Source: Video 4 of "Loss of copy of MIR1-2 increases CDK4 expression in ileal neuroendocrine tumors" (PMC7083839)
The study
The authors ask whether MIR1-3p, a microRNA encoded by a gene on chromosome 18 and complementary in sequence to the mRNAs of some cell cycle genes, affects human neuroendocrine tumour cell lines. They transfect cells with MIR1-3p or a control microRNA.

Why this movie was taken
It is one of four growth movies (two cell lines, each with control or MIR1-3p). This one should be QGP1, a human pancreatic neuroendocrine tumour line, treated with MIR1-3p; Video 3 is its control. The match rests on file order, as no label in the frames names the line or treatment. MicroRNA was reverse transfected about 16 h before imaging began. Single panel, greyscale images from an Incucyte ZOOM live cell microscope; no fluorescent marker is mentioned. One representative field, 1.70 x 1.27 mm, a frame every 2 h; printed clock from day 0, 0:00 to day 3, 22:00. Scale bar 300 µm.

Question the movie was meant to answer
How do the number, shape and coverage of the cells change over about four days after MIR1-3p transfection?

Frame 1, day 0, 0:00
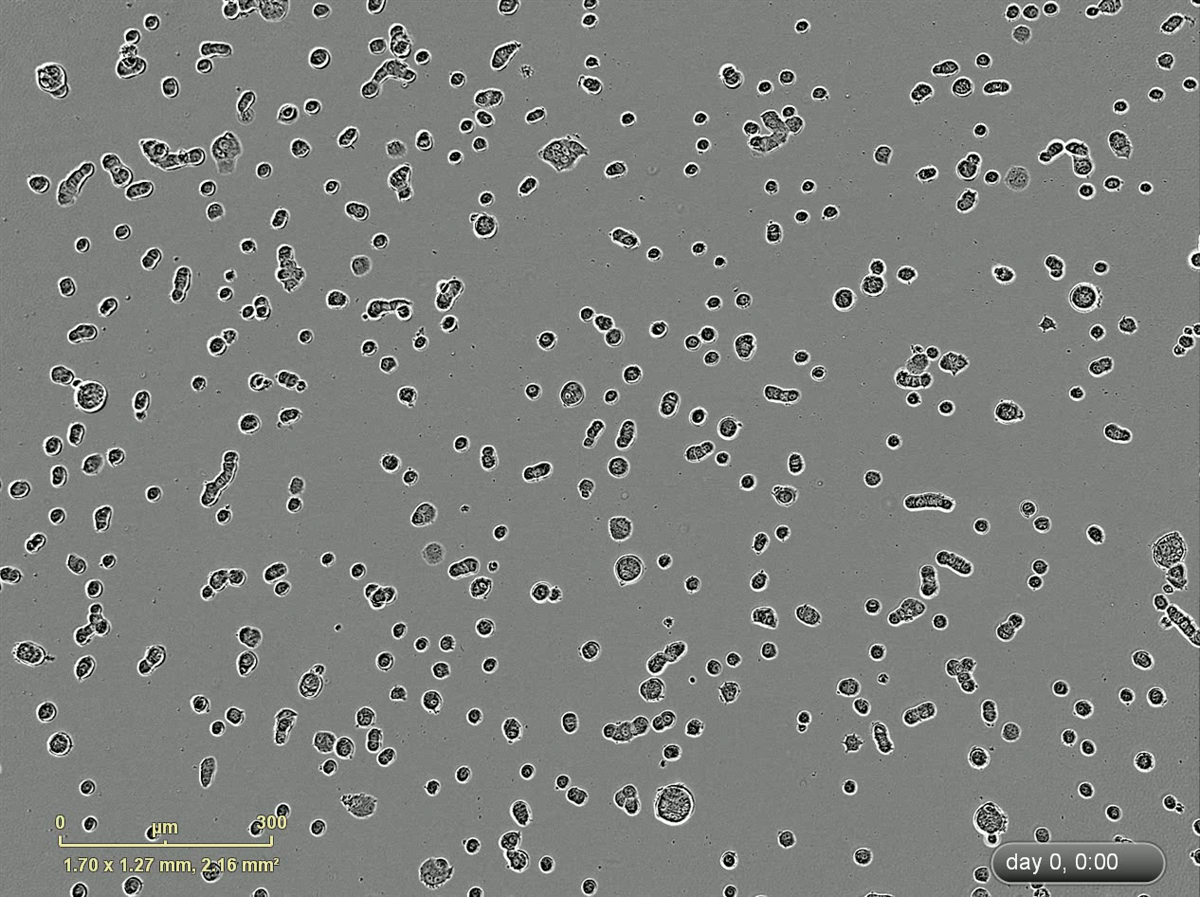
These are most likely QGP1 cells, a human pancreatic neuroendocrine tumour line that normally adheres to plastic, spreads and divides into cohesive epithelial islands. In reverse transfection, cells settle onto the microRNA-lipid complexes and take them up while attaching. Once inside, MIR1-3p should load onto Argonaute, and the resulting silencing complex pairs with matching sites, usually in the 3' untranslated regions of target mRNAs, blocking their translation and speeding their decay. If the targets include cell cycle drivers, the cells should lose those proteins gradually as existing stocks turn over, so fewer would enter S phase and population growth would slow. The movie tests this only indirectly, through cell number, shape and coverage.

About 16 h after transfection, the population is sparse and poorly spread. Most cells are still compact and rounded, roughly 20 µm across, and much of the plastic is bare. Many sit singly, while others form pairs or short chains, which could be sisters from recent divisions or cells that settled together. A few much larger bodies, near 50 µm, may be polyploid cells or tight clumps, and some pale, granular, low-contrast cells are either unusually thin or dying, which one frame cannot decide. The control field (Video 3) starts with the same mix of round cells, large bodies and pale cells, only slightly denser, so the rounding reflects recent plating or the lipid rather than MIR1-3p.

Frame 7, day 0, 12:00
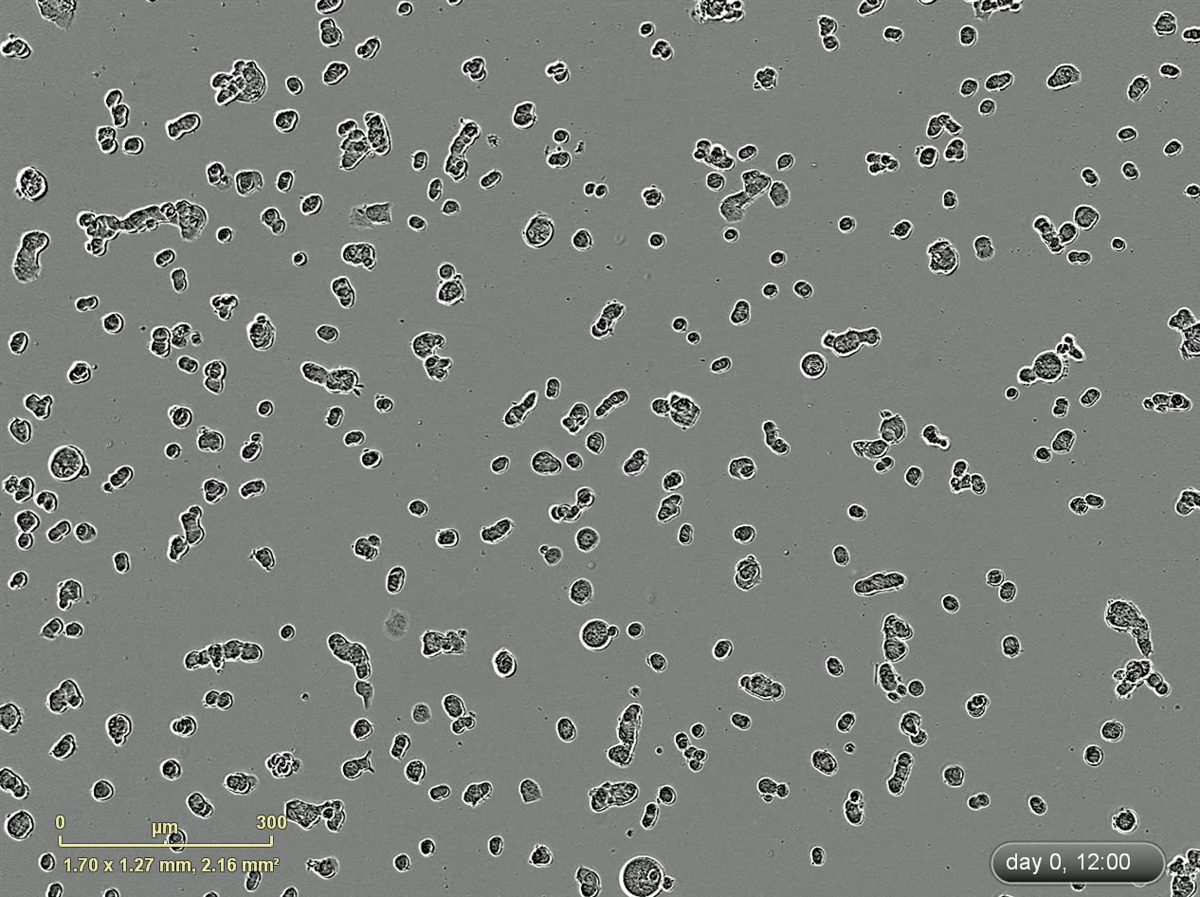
The cells are now finding one another and sticking together, while hardly spreading on the plastic. Many neighbours that were separate at the start have closed gaps of a few cell widths and become doublets, triplets and short chains, leaving fewer isolated cells. They gather over several hours rather than in one step, which suggests that weakly attached cells crawl or jostle until they touch and then hold on, probably through E-cadherin, which QGP1 makes in quantity (PMC7140066). Control cells gather just as much by this time, so this is what QGP1 cells do after plating and not a response to MIR1-3p. Most stay rounded, so cell-cell adhesion seems to be outpacing adhesion to the plastic; only a few extend pointed protrusions.

Some new lobes could be daughter cells, but a 2 h interval rarely separates division from joining, and the field also shifts, so edge cells swap. Coverage shows little or no gain about 28 h after transfection, and the control gains little either, so post-plating lag explains it without any slowing of the cell cycle. The largest bodies persist without breaking up. One pale, granular cell also persists and changes outline, so it is probably thin but alive.

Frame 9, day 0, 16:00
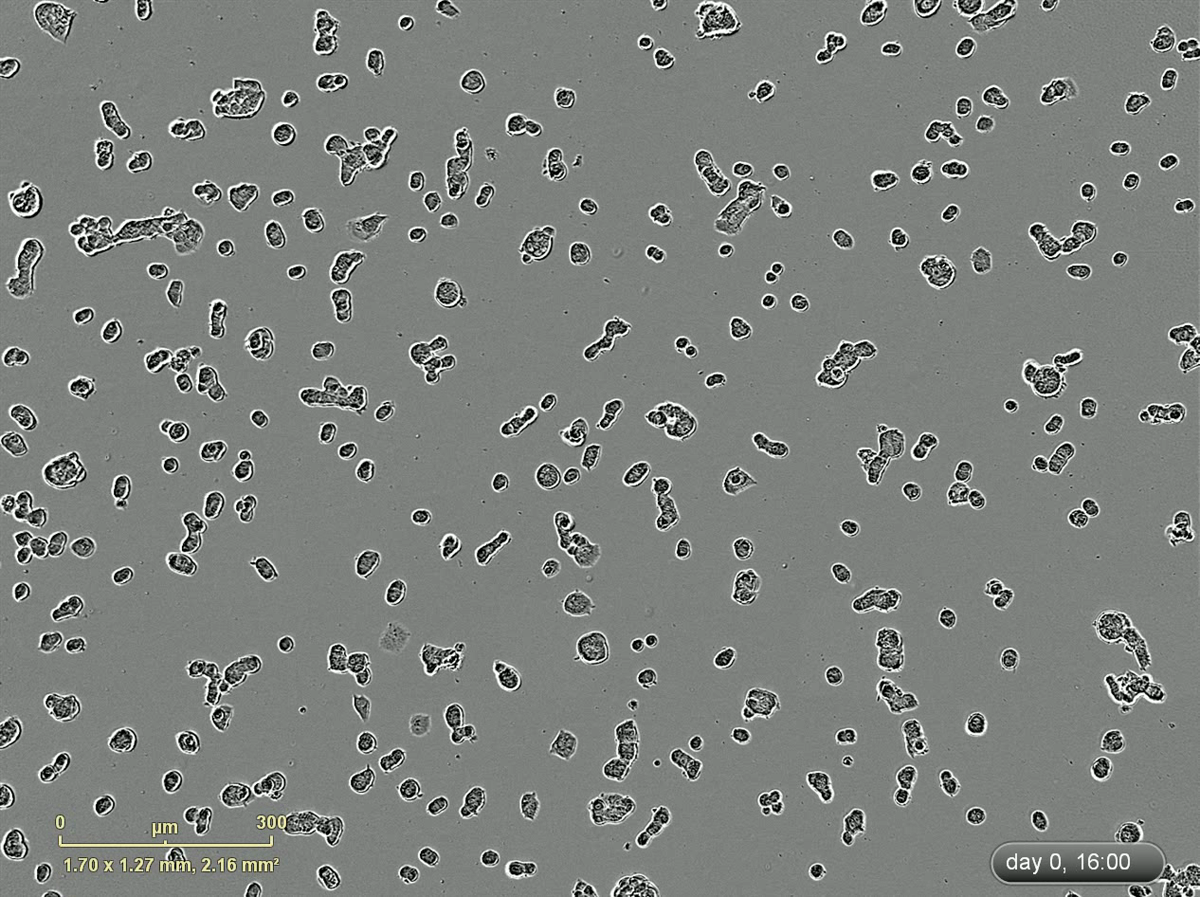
The cells keep remodelling their small aggregates, and their contacts look reversible. One straight chain bends into a branched cluster as a neighbouring pair meets its lower arm, while a tapered cell breaks away from the end of another chain. A few larger clumps draw their separate lobes into a tighter outline, as if cortical tension and adhesion were compacting them.

Adhesion to the plastic also seems to be strengthening in a minority: some formerly round cells, and a couple of the large bodies, become angular with short points, probably as integrin contacts anchor actin-rich protrusions. Most cells remain compact.

Several lobed bodies become smooth ovals within 2 to 4 h, so some lobes I read earlier as joined cells or possible daughters may have been transient blebs or overlapping cells. No clear division or wave of death is visible, and coverage barely changes about 32 h after transfection. Slow cycling remains possible, but not attributable to MIR1-3p without the control.

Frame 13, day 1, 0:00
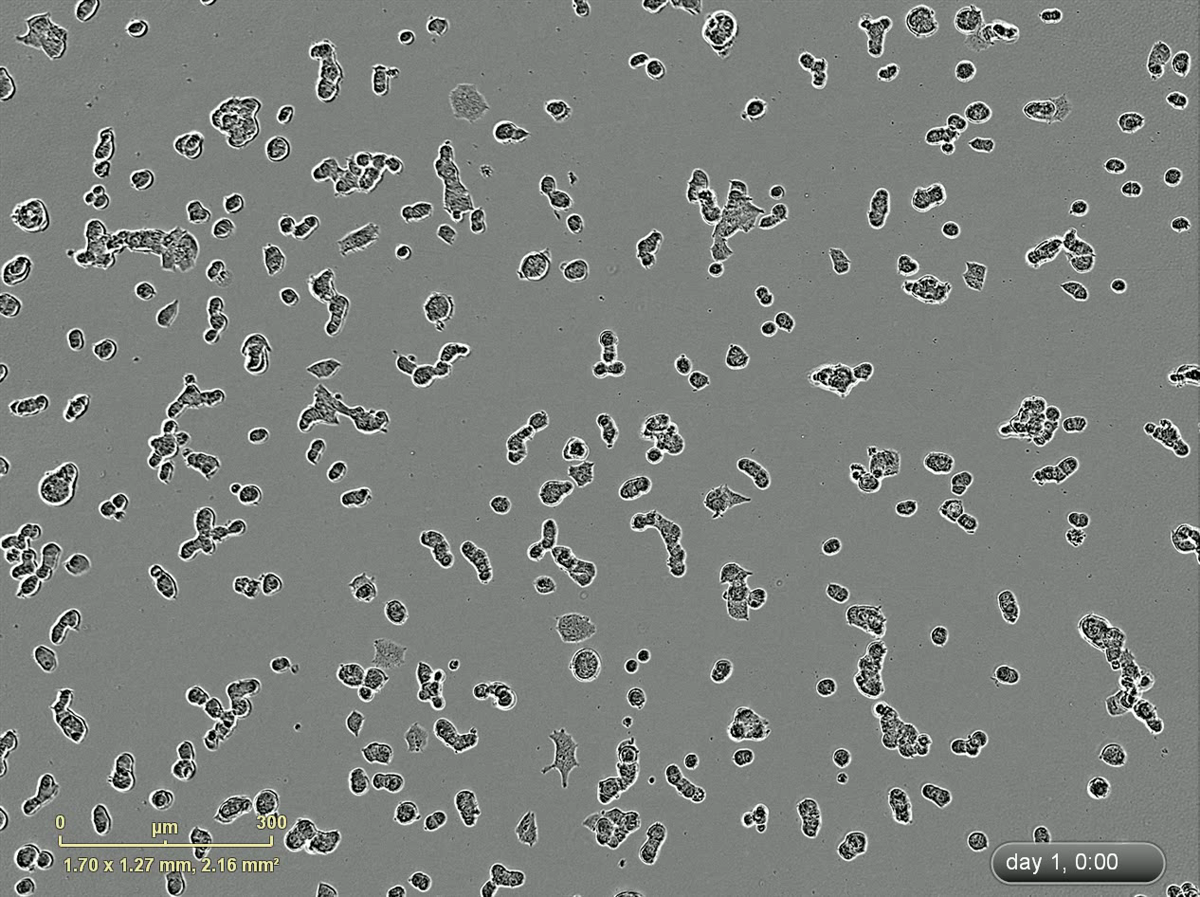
The cells are strengthening their grip on the plastic in places, and a minority now spread properly. One angular cell becomes a flat star with several arms and begins to lengthen, and two aggregates flatten partly into thin, pointed sheets while their other members stay round. In mixed clusters, spread cells probably anchor the group through integrin contacts and actin-rich protrusions as their neighbours hold on by cell-cell adhesion. Other clumps meet end to end and build longer, irregular chains.

Two pale, granular cells persist and now have spiky edges, which fits thin, attached, living cells.

A sharp midline crosses one isolated oval cell within the last 2 h, as in late cytokinesis. The halves together look no larger than the cell did before and have not parted, so division is not established. Coverage is up only 10 to 20% since the start, about 40 h after transfection, and mostly by spreading. The control field is up 20 to 30% and has few stars or pointed sheets; its groups stay rounded and mostly smooth-edged. Pointed, separate spreading is therefore a candidate effect of MIR1-3p, though only one field of each is seen.

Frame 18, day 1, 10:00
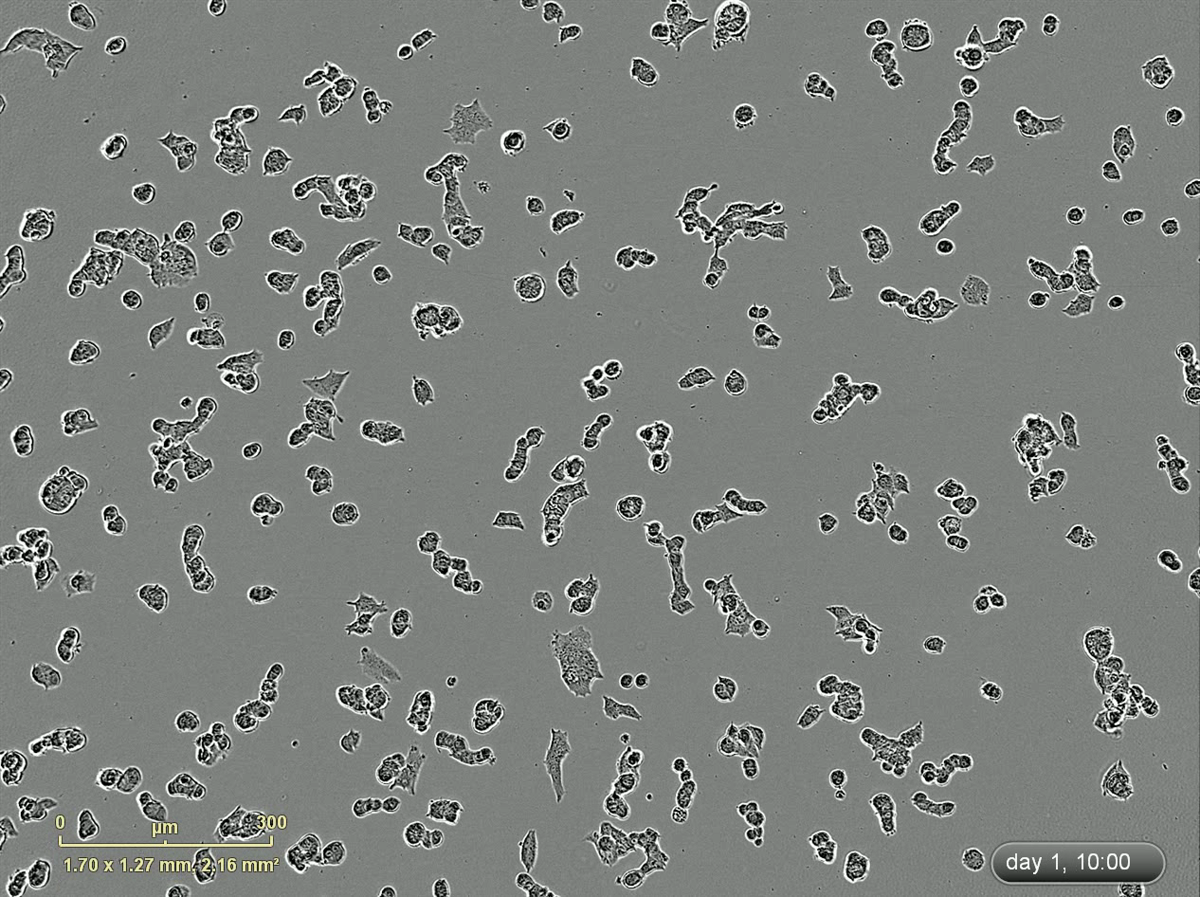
The cells are shifting further from balling up toward gripping the plastic, though most still stay compact. A large round body touches a pale, granular neighbour, then flattens against it over about 4 h, and together they make one broad, ragged-edged sheet. Contact with a spread cell may help a rounded one anchor, perhaps through deposited matrix, but late attachment alone could explain it. This supports the view that these pale cells are thin and alive. The multi-armed star cell narrows gradually over about 10 h, through a strap shape into a tapered spindle, probably as its adhesions become concentrated at two ends.

Cell-cell bonds remain reversible. One spread cluster loses its side arm in the last 2 h, and the freed piece pulls into a compact oval, as expected when cortical tension goes unopposed; a branched chain also splits in two.

The isolated cell that showed a midline at day 1, 0:00 is a single oval again within 2 h and stays so, so it did not complete a division. One spiky cell becomes two-lobed, but without visible rounding, so division is uncertain there too. At about 50 h after transfection, coverage rises modestly, mainly through spreading, with no clear burst of division or death.

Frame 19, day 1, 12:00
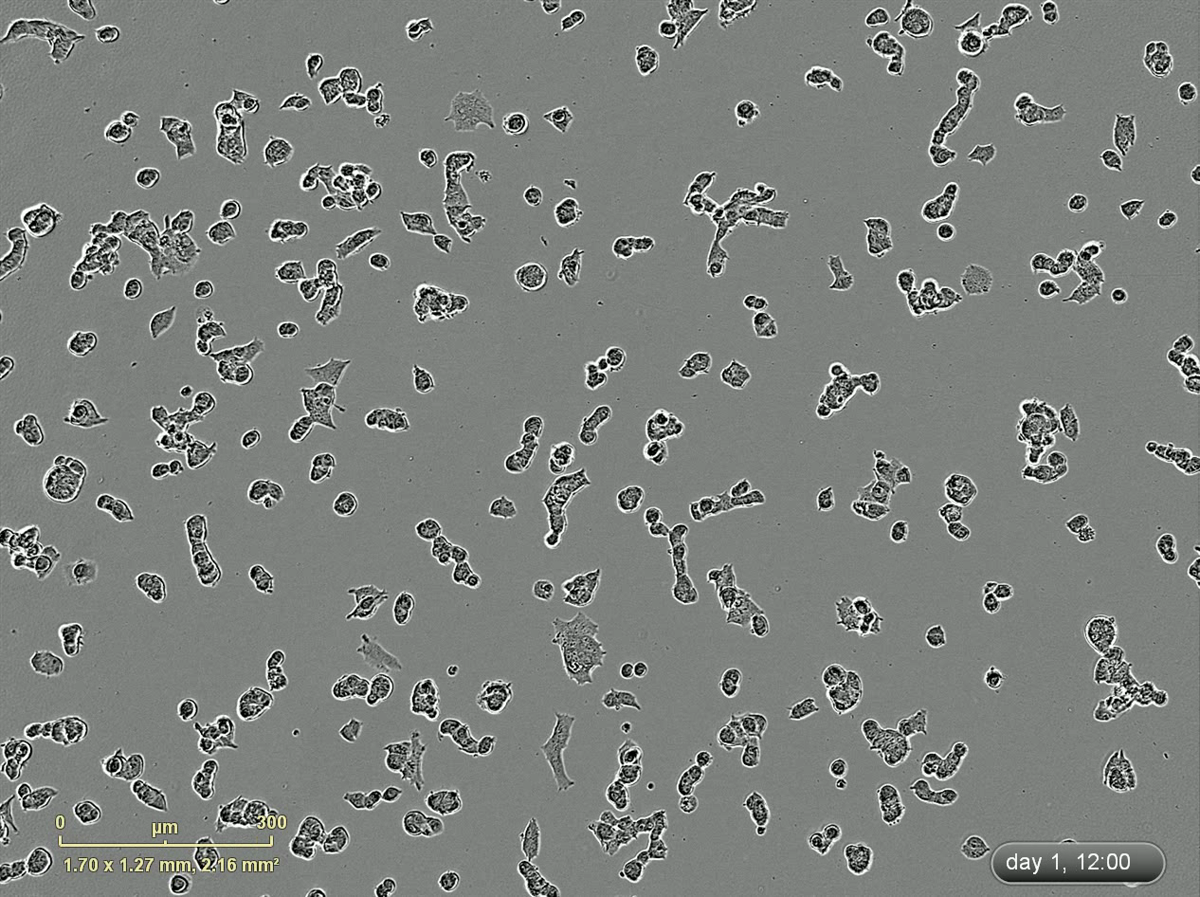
The cells are trading rounding for spreading one cluster at a time, with coverage almost unchanged. One compact cell flattens into a pointed, skirted shape within 2 h, a doublet stretches and tapers at one end, and a lobed trio puts out short points, probably as integrin contacts hold actin-driven protrusions. A round clump touching a thin, spiky cell also flattens against it, a second case like the merger described earlier. That makes anchoring through a spread neighbour somewhat more plausible, though independent late spreading still fits.

Spreading remains reversible. An armed cluster pulls into a compact, spiky clump, a thin star-shaped cell loses its spikes, and the two lobes at a chain's end tighten into one smooth oval, as cortical tension and cell-cell adhesion would do. A small pair also separates from a branched cluster.

I see no clear division or death. About 52 h after transfection, coverage is up 20 to 30% since the start, against 30 to 45% in the control field, where groups close into rounded clusters and few cells put out points. That fits somewhat slower expansion with MIR1-3p, but cell shape also alters coverage, so it does not measure cycling.

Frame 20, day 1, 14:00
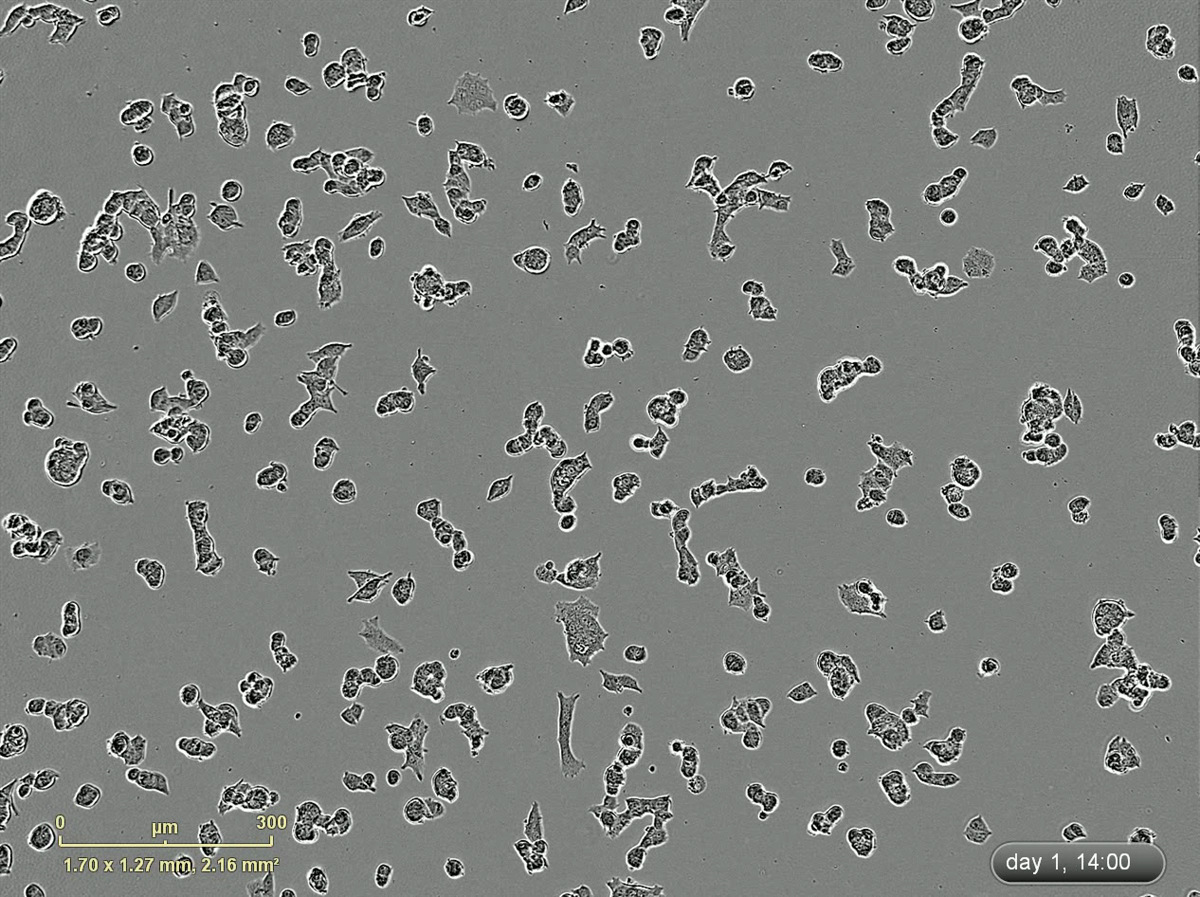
The cells keep testing both kinds of grip, making and breaking contacts while a few more anchor to the plastic. One smooth chain flattens at its ends into an angular foot, a spread cluster lengthens an arm, and a round cell becomes pointed at both ends, probably as integrin contacts hold actin-rich protrusions.

A spiky cluster now reaches a neighbouring round cell through a narrow arm, and a chain meets the clump beside it, so protrusions may actively help cells find partners. Elsewhere a pair separates from a large smooth body, which then shows several round lobes. That suggests this body was a tight clump whose junctions loosened, although blebbing is possible.

Two small touching cells become one oval, again showing that lobe counts are a poor measure of division. About 54 h after transfection, I see no unambiguous division or wave of death, and coverage rises little.

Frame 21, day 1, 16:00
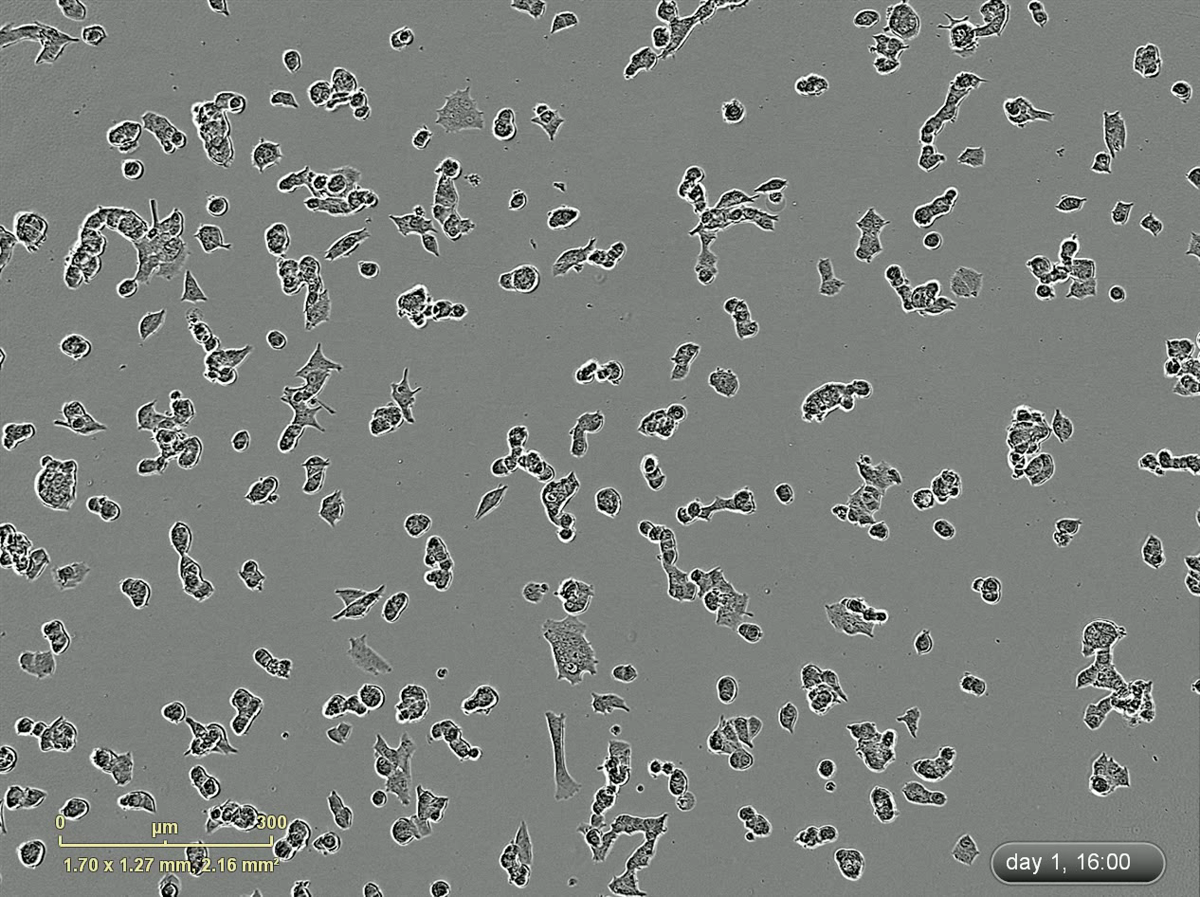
The cells still spend more activity on changing shape and partners than on visible growth. One smooth round cell becomes angular and spiky within 2 h, apparently without touching a neighbour. It probably anchors through its own integrin contacts, so this weakens my suggestion that a spread neighbour helps; independent late spreading suffices here. A lobed body elsewhere also flattens into a spiky sheet.

Cell-cell bonds are made and broken at similar times. A straight chain pinches to a thin neck, leaving its end cell teardrop-shaped, as expected when cells pull on a shrinking junction. Cytokinesis is less likely, since no rounding is seen beforehand, but 2 h sampling could miss it. Another chain sheds its end cell, a four-lobed rosette opens into a bent chain, and a long chain joins the spread cluster beside it.

About 56 h after transfection, I see no clear division or death, and coverage barely rises. That fits slow cycling, with the cause still untested.

